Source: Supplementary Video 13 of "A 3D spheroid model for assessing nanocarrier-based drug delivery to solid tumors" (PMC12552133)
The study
The authors mix human cancer cells with stromal cells in low-attachment wells to make 3D co-cultures, and characterise them as models of solid tumours for testing drugs and nanocarriers. Most of the work is on pancreatic cancer; this movie belongs to a part that applies the method to lung cancer.

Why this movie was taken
It follows A549 lung adenocarcinoma cells mixed with WI-38 lung fibroblasts, in medium without Matrigel (an added extracellular matrix); a companion movie shows the same mixture with 2.5% Matrigel. Cells were seeded in an ultra-low-attachment round-bottom 96-well plate, left to settle, centrifuged, and imaged in an Incucyte live-cell system. No drug is mentioned. The view is a single greyscale transmitted-light panel with no fluorescent marker, so the two cell types are not distinguished by colour. The printed clock runs from 0 d 0 h to 7 d 0 h over 23 frames. Scale bar 1 mm; field 4.34 x 3.25 mm.

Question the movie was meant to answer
How do the size, shape and compactness of this co-culture change, if at all, over seven days without added matrix?

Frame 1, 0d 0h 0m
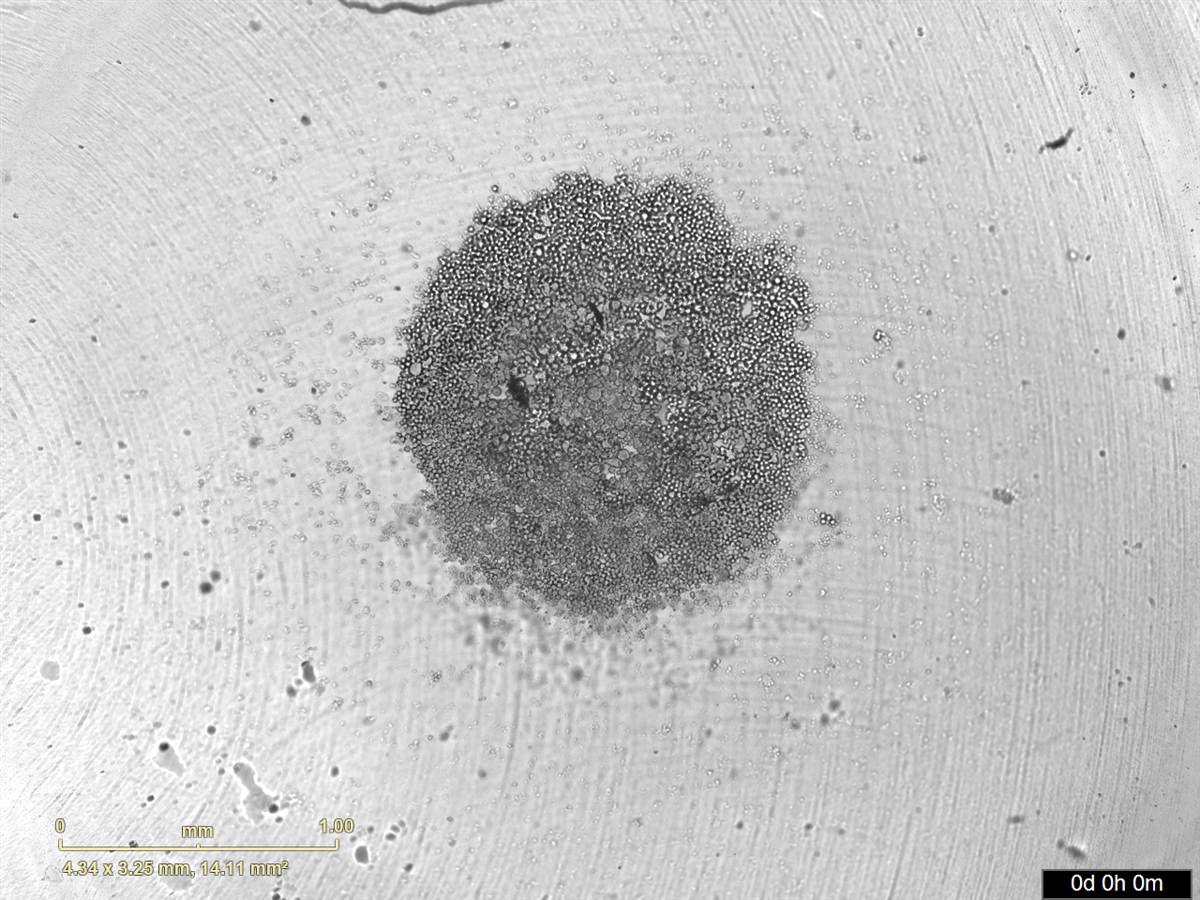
A549 lung adenocarcinoma cells and WI-38 lung fibroblasts have been brought together as a small tumour-like mixture, with the fibroblasts standing in for stroma. The ultra-low-attachment surface denies both cell types a substrate, so their main available partners are each other. In other systems, spheroids form by aggregation, then compaction, then growth; in three mammary lines E-cadherin and actin act in both of the first two phases, with integrin-dependent signalling contributing to a degree that differs between lines [PMC6361217]. In another lung model, A549 cells alone made rugged, fragile spheroids, while adding SV-80 fibroblasts made them tight and smooth, which the authors link to fibroblast fibronectin [PMC3963897]. Without Matrigel, this co-culture must rely on adhesion, contractility and matrix of its own making, and the movie tests how far these can compact it over seven days.

At time zero the cells have been gathered but not yet integrated into a tissue. They form a disc about 1.5–1.6 mm across, in which individual rounded cells are still resolved, small gaps remain between them, and the margin is ragged, with single cells scattered outside. This arrangement probably reflects settling and centrifugation into the round bottom rather than active cell pulling. The disc transmits light nearly throughout, consistent with a layer only one to a few cells deep. Cancer cells and fibroblasts cannot be told apart while both are rounded and unlabelled.

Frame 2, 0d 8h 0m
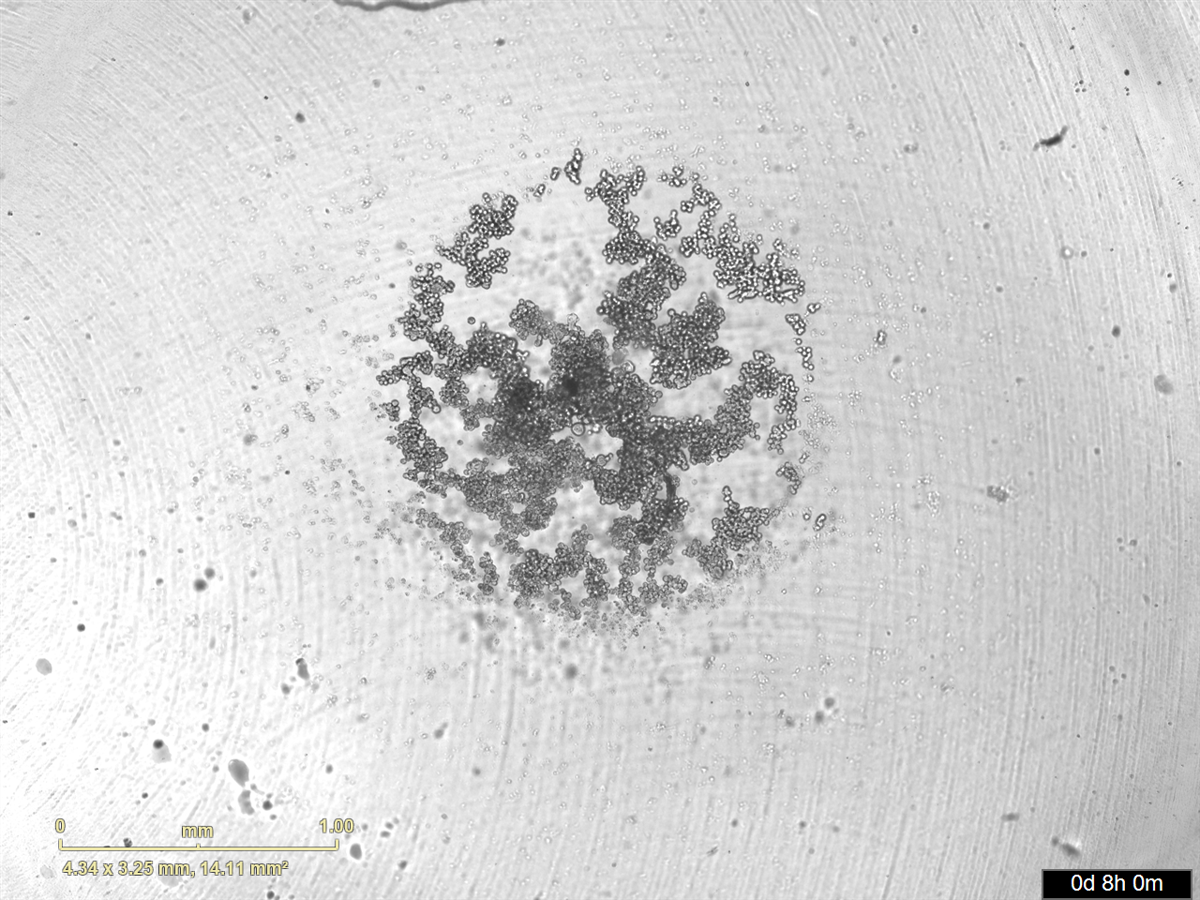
Over the first eight hours the cells have begun sticking to one another, but they gather into local clusters rather than drawing in as one body. The near-continuous disc has opened into a branching network of clumps and chains with cell-free gaps, while its outer reach is still about 1.5 mm. Cells that once covered the gaps have probably been drawn into neighbouring clumps, which look darker and several cells deep, especially near the centre. This resembles dewetting: where cells bind each other more strongly than the surface, a thin sheet breaks up and thickens.

Individual rounded cells are still resolved along the lumpy clump edges, so contacts remain loose and tissue-like smoothing has not begun. Early integrin and cadherin bonds, with some actomyosin pull, could explain this, though movement of the medium or passive rolling down the curved well may contribute. Several peripheral clumps are already separated from the central network, so tension cannot pass directly through cells to gather them in.

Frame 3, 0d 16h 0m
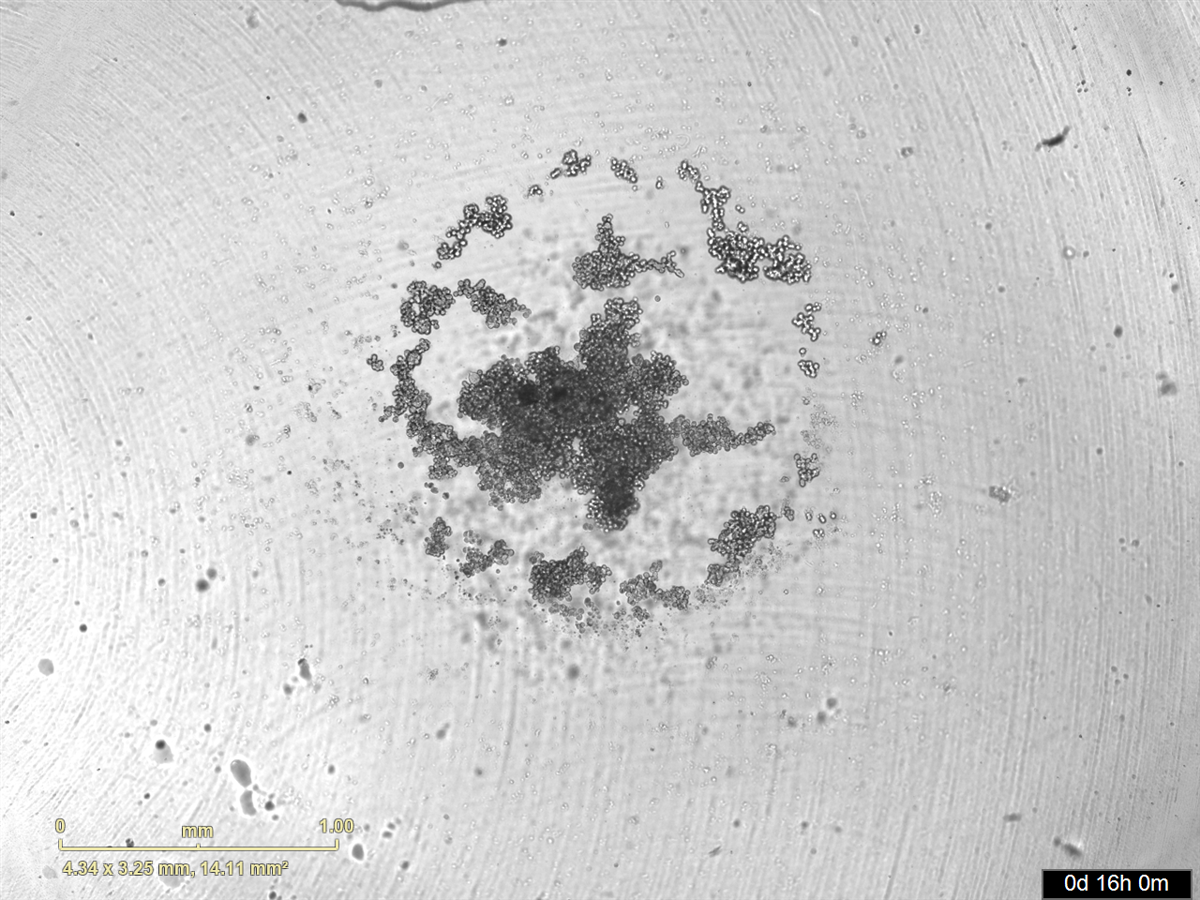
The connected part of the co-culture is now contracting into a single body. The lace-like centre has closed most of its holes and become a denser, lobed mass roughly 0.8 mm across. Clumps on the upper right have merged into it, and the right-hand branches have shortened to a tapering arm. Strengthening adhesions and actomyosin tension transmitted from cell to cell probably drive this, with fibroblasts likely contributing much of the pull, though unlabelled cells cannot show that.

The outlying clumps support this reading: those without a link to the centre remain near the original margin, still about 1.5 mm across, while the space inside has largely cleared. Passive rolling down the well should have brought them in too, so it now looks less likely as the main cause, unless the rim clumps are held by weak attachment or well shape. The upper branch has parted, stranding one cluster, so pulling can also break thin bridges. Cells remain individually rounded, so compaction is incomplete.

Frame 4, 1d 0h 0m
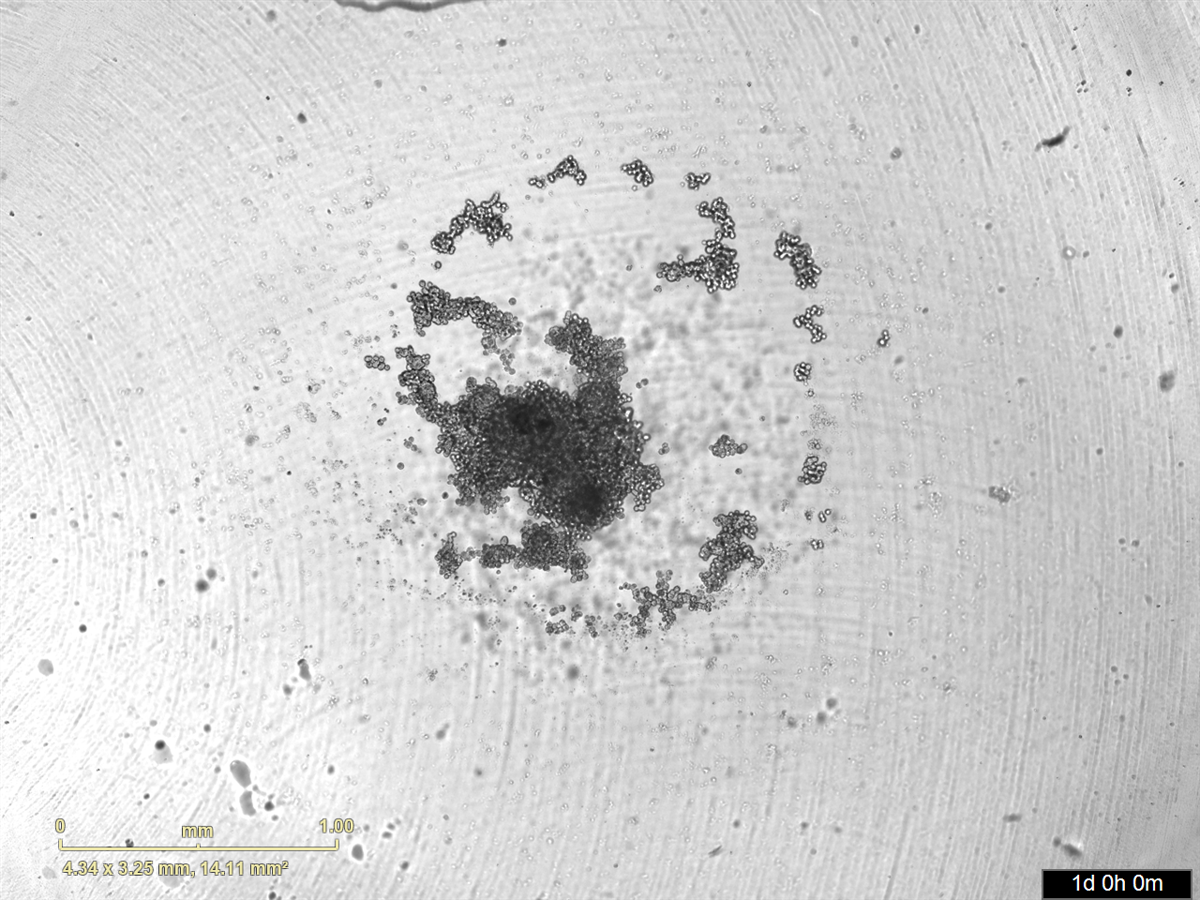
The main aggregate is still thickening and drawing in its arms, and it is now also gaining cells from outlying clumps. Its core is darker, with fewer holes and an indented main body about 0.7 mm across, so cells are probably stacking deeper as contacts tighten. The right-hand arm has gone except for a small stranded cluster, suggesting that most of it was pulled in after a weak bridge broke. The isolated upper cluster has left its position and probably joined the upper lobe, though eight-hour gaps hide the docking.

Lower rim clumps have linked into a chain that now touches the body, and part of the upper-right clump has moved inward. This corrects the earlier reading: clumps without a visible link can come in, so rolling, medium movement or unseen cell contacts remain possible. The body has shifted toward the lower left, where chains attach, perhaps because they pull it. Many rim clumps persist, and marginal cells remain rounded, without a smooth tissue surface.

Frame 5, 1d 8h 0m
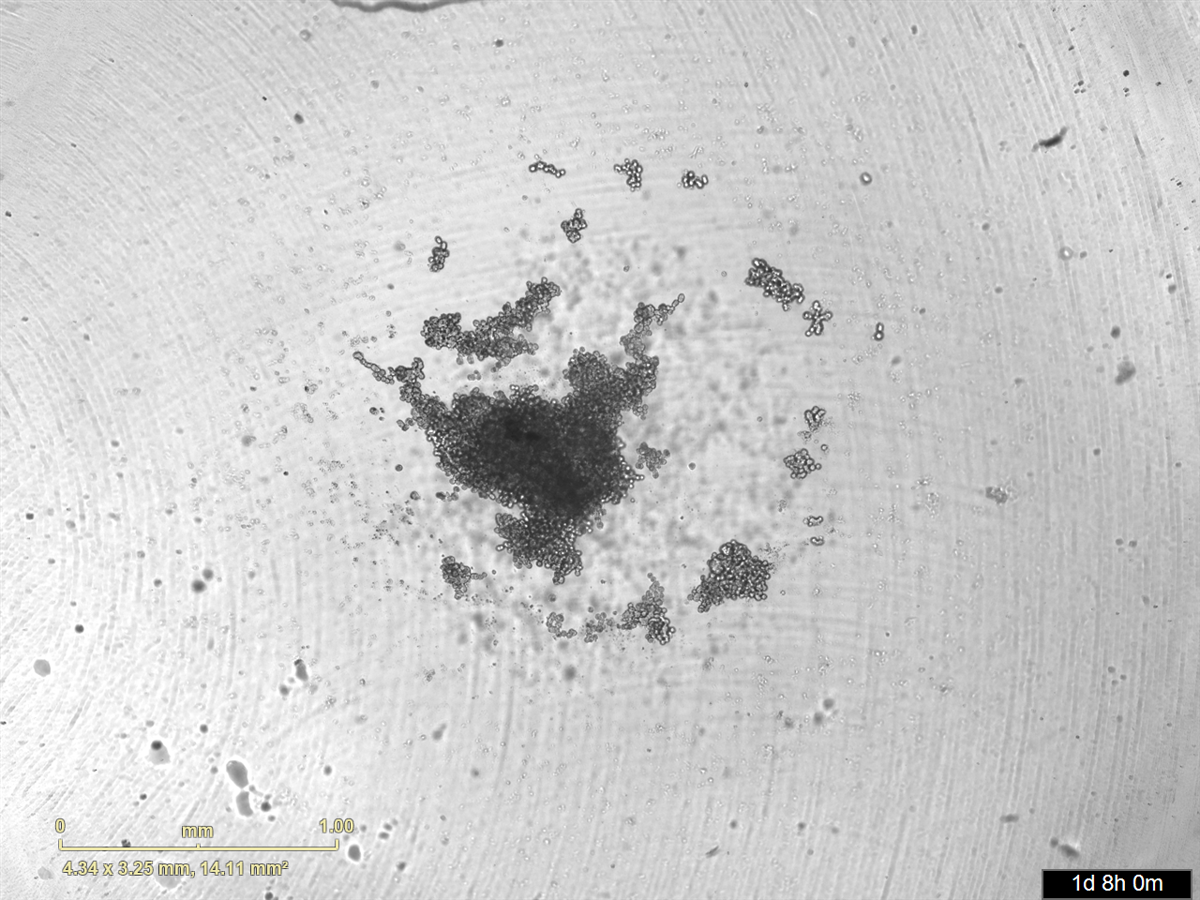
The co-culture is consolidating at two scales: the main aggregate is evening out and taking in neighbours, while separate clumps tighten by themselves. The body stays roughly 0.7 mm across; its two dark areas have blended into a more uniform core and its lower-left indentation has filled. The core is hardly darker than eight hours ago and still grainy with cells, so this looks like redistribution more than strong thickening. The two darkest marks within it are small dark inclusions, visible since 16 h, not deeper tissue. Adhesion and cortical tension that reduce exposed surface could explain the evening out, with incoming clumps adding material. The lower-right rim cluster has come away from the chain beside it and rounded into a denser clump while still well away from the body, showing that local compaction does not require a link to it.

Recruitment continues from above, where the large upper-right clump has probably docked to form a new arm ending in a thin file of cells. Two upper-left clumps appear to have fused. The stranded right-hand cluster has come about a quarter of a millimetre inward without a visible bridge, so rolling or unseen contacts remain possible. Meanwhile, the lower chain has parted, leaving its outer end behind as most joins the lower lobe. Rounded marginal cells show that surface smoothing still lags behind.

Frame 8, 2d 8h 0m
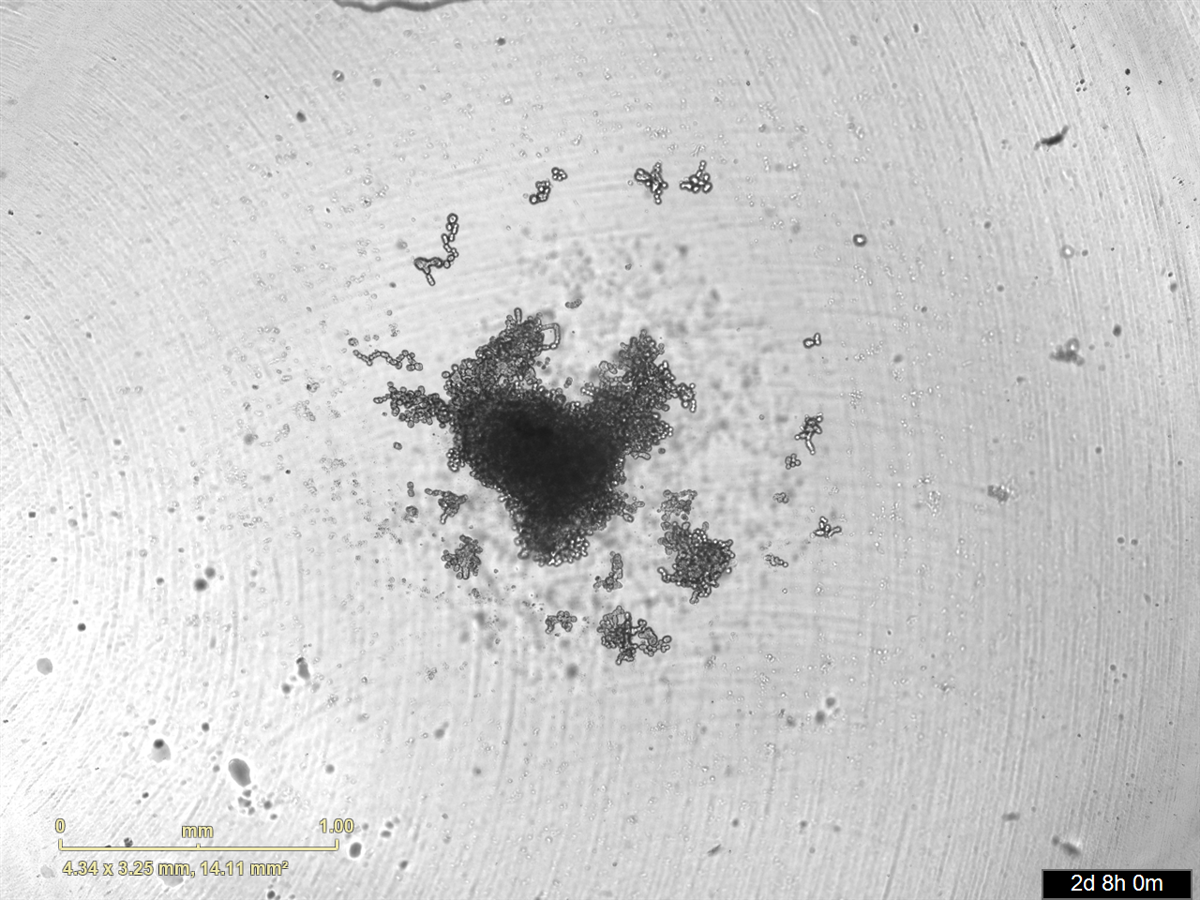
The main aggregate is growing by coalescence, and its core has become darker and broader: the darkest region, below about a third of background brightness, has roughly doubled in area, so cells are probably stacking deeper. The stranded right-hand cluster left the gap beside the body within eight hours and was apparently taken up. The fused upper-left band has docked and its base has merged broadly with the body, closing the gap between them. Another upper-right rim clump has disappeared as that arm thickened, so it probably joined. The lower lobe's neck has filled until lobe and core are nearly continuous, as expected if adhesion and cortical tension reduce exposed surface.

The clumps also recruit each other: a second small right-hand cluster came in from the rim to near the body, then apparently joined the lower-right clump, which has itself drifted inward. Several small rim clusters, however, have opened into branched files of cells, and the lower-right clump has grown short projections, so the local tightening I described earlier is not general. Rearrangement, or divisions whose daughters stay attached, could produce such files. Their persistence, with the arms, suggests weak rounding tension at the margin without added matrix.

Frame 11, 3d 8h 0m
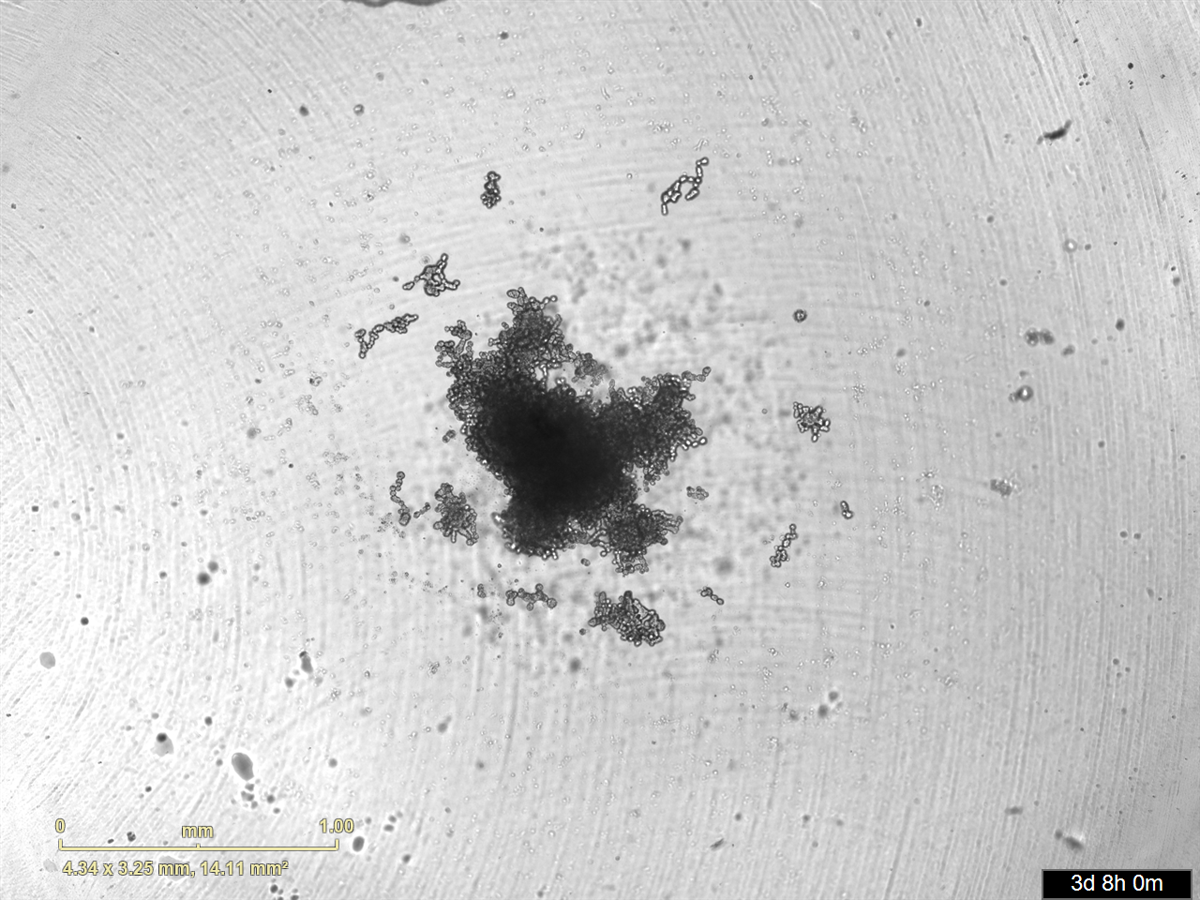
The main aggregate is still growing chiefly by capturing neighbours, and its core is thickening: the dark region has spread into the lower lobe and now looks almost uniformly dark. The lower-right clump first gained a thin cellular link to the body, then closed the gap and docked, its contact now widening into the lower lobe. That order fits tension carried through cells, though drift down the well could have helped. A small upper rim cluster, by contrast, came in without a visible bridge and reached the notch between the upper arms, so passive transport or unseen contacts also remain likely.

Bridges do not always succeed. A thin file briefly joined the lower lobe to the bottom clump, then disappeared, leaving that clump separate but more tightly packed. On the left, a free file of cells attached to the left arm within eight hours but was loose again by the next frame, and it remains separate. The arm itself has folded against the upper-left arm, whose looped file has vanished, probably reabsorbed. The margin stays branched and its cells rounded, so cohesion is gathering cells faster than surface tension smooths them. Division may add cells, but cannot be separated from recruitment here.

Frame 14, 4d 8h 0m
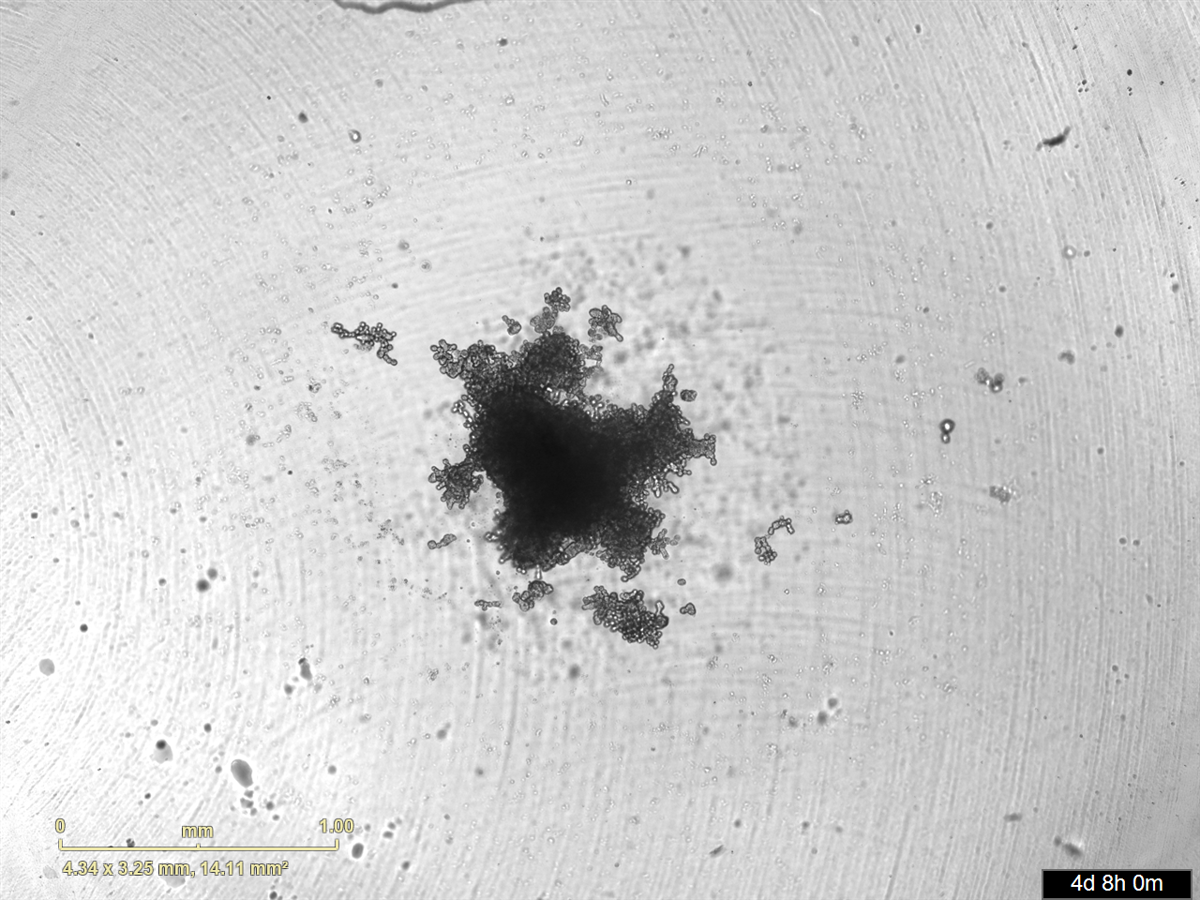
The co-culture is still growing mainly by recruitment, and its outlying rim has largely emptied into the main body. The lower-left clump first took up its neighbouring file of cells, then docked on the body's left flank. An upper-left cluster has apparently joined the upper-left arm, and the right-hand cluster probably now forms the new projection on the right arm.

The two uppermost clusters moved about 0.4–0.5 mm inward, mostly in the last sixteen hours, with no visible bridge. They now lie beside the upper arm, not clearly fused. Such convergence from several sides strengthens the case for passive drift down the well, with adhesion capturing clusters on contact, though unseen protrusions or medium flow remain possible.

The opaque core has spread into the bases of the right arm and lower-right lobe, so cells are probably stacking deeper there. Newly captured clusters still project as arms, and a thin link reaches a small cluster below the lower lobe, while the larger bottom clump stays separate. Capture therefore still outpaces rounding.

